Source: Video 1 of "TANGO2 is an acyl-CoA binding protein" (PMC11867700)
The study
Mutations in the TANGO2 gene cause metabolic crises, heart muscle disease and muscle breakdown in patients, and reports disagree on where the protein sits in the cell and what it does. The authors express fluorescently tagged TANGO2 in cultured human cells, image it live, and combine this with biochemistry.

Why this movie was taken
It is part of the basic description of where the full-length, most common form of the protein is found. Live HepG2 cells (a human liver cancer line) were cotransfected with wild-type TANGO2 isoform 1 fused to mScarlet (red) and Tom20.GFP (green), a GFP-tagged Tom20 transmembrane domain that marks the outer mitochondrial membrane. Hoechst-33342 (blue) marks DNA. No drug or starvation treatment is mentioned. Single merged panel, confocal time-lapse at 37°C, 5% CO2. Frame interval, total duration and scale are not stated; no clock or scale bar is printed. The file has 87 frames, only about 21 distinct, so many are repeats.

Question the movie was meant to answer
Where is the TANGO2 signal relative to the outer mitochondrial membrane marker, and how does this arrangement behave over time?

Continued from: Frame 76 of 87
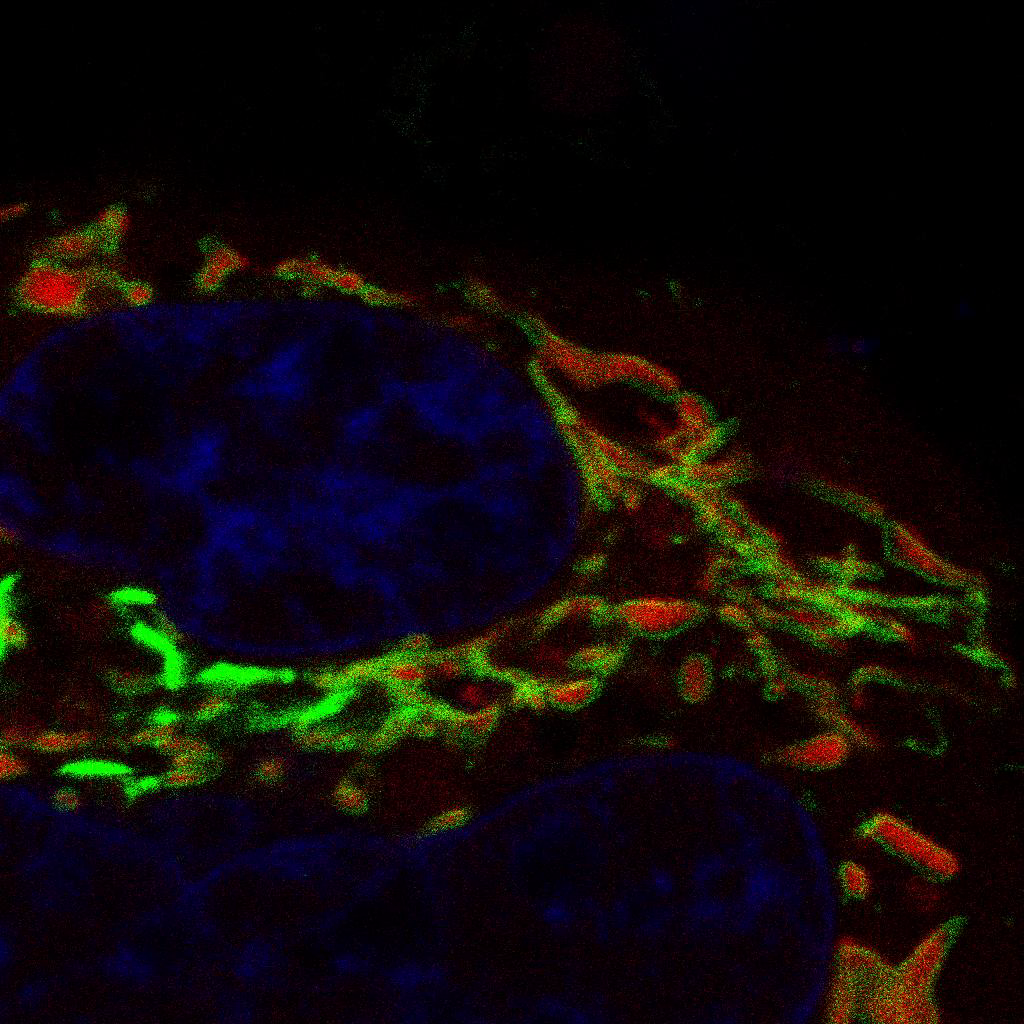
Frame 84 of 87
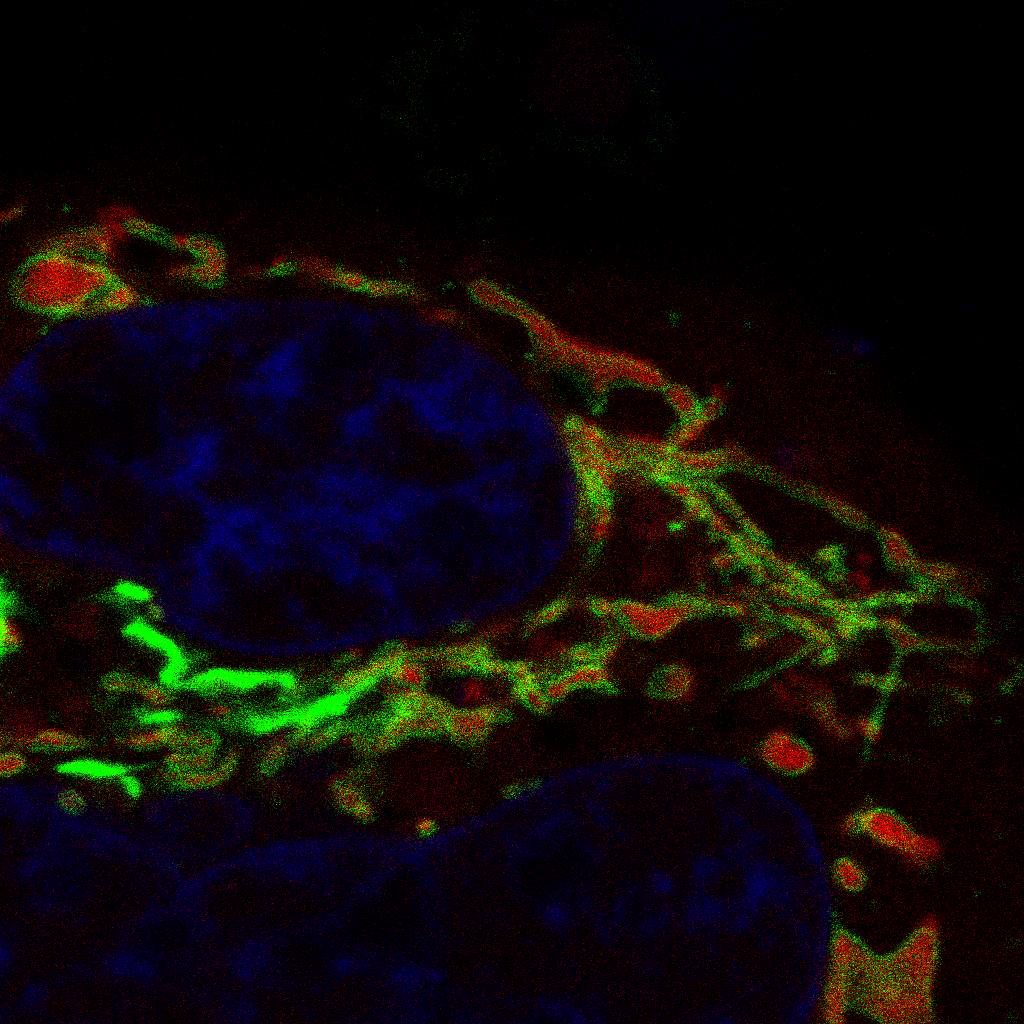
The outer network opens from a bundle of tubules into a looser mesh of thin struts, while wider mitochondria shorten or round up. The lemon-shaped mitochondrion regains its link to the outer tubules early, and the link then draws out into a thin line. So brief a gap makes a lasting division there less likely, though contact, fusion or refocusing could each explain the link. New thin processes reach toward the lower nucleus, probably drawn out along microtubules. One shows almost only Tom20, as expected where there is little internal volume; the longer one carries some TANGO2, especially near its tip.

Near the lower nucleus, the thickened mitochondrion that had touched the branched line moves clear of it, shortens and becomes a round body with TANGO2 inside a Tom20 rim. It had its own outline while touching, so separation of two neighbours is likelier than fission; the line itself then dims, probably by leaving focus.

The swollen mitochondrion beyond the upper nucleus again shows a clear rim around TANGO2. In the elongated mitochondrion by the lower nucleus, TANGO2 now extends past Tom20 at one end, probably because it moved between scans. The newer intense Tom20 segments lengthen and one comes into contact with the old clump, still without visibly gaining TANGO2.

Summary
HepG2 mitochondria form a network that moves and changes shape, probably pulled along microtubules by motors. TANGO2 travels with it, mostly inside a Tom20-labelled outer membrane. The frame interval is unknown, so times are frame numbers.

At frame 1 the network mixes tubules and short pieces around nearly stationary nuclei. Tubules beside the upper nucleus cluster by frame 13, stretch toward the cell edge by 26, coil by 34 and loosen by 43. A broad body against the upper nucleus narrows into a tube with a TANGO2 core, mainly from 43 onward. Between the nuclei, a tubule thickens into a spindle by 51, extends to the outer network by 63, loses its link at 76 and regains it by 80. Near the lower nucleus, short pieces align and scatter, and a long mitochondrion thickens from 63, touches one such line at 76 and stands alone as a round body by 84. Fusion and fission are plausible elsewhere, but none is resolved.

Thick, rounded mitochondria keep TANGO2-rich cores throughout, while some of the thinnest processes show mostly Tom20. Intense Tom20 structures poor in TANGO2 grow more extensive late, mainly between 63 and 80.

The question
Most visible TANGO2 lies within mitochondria, inside the outer-membrane marker, and stays there as they move and change shape. Thick mitochondria show this best: TANGO2 fills the core and Tom20 forms the rim at frames 1, 26, 63 and 84. The ratio of TANGO2 to Tom20 also rises almost fourfold from the thinnest to the widest mitochondria measured, as expected if one fills the interior and the other coats the surface. Side-by-side offsets, as at 43, later improve and probably reflect movement between channel scans. Earlier work found TANGO2 close enough to Tom20 for energy transfer and proposed a role on the cytoplasmic face (PMC10042531); a minor pool there is not excluded, but the cores argue against it being the main one.

The movie answers clearly for thick mitochondria, but only partly overall. Thin tubules are too narrow to separate the signals, two broad bodies show the markers overlapping across their face, and light microscopy cannot distinguish matrix from inner membrane or, securely, intermembrane space. The faint haze in cytoplasm and nuclei is probably partly unimported protein. Over-expressed, tagged protein may also not match endogenous TANGO2.

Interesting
1. New intense Tom20 segments appear and lengthen below the upper nucleus, mainly between 63 and 80, with TANGO2 barely above the cytoplasmic level. Excess marker may be building abnormal membranes, or these mitochondria may import poorly. I am confident of the pattern but not the cause; entry into focus could explain some growth. Lower marker expression, a matrix marker, a membrane-potential dye and correlative electron microscopy would help.

2. Swollen, TANGO2-rich mitochondria coexist with thin tubules that carry much less TANGO2. TANGO2 may simply follow internal volume. The swollen one beyond the upper nucleus has a larger profile at 84 than at 26, but its size fluctuates and was already larger at 1 than at 26, so progressive swelling is not established. My confidence in volume-following is moderate. Compare TANGO2 with a matrix marker, tag the endogenous gene, and vary light dose.

3. A broad mitochondrial body beside the lower nucleus, partly outside the field, stays in place from 1 to 84 while the outer network reorganises. It may be tethered, or several mitochondria pressed together; this is a guess. Z-stacks, photoactivation of a matrix protein and microtubule disruption would test continuity and anchoring.

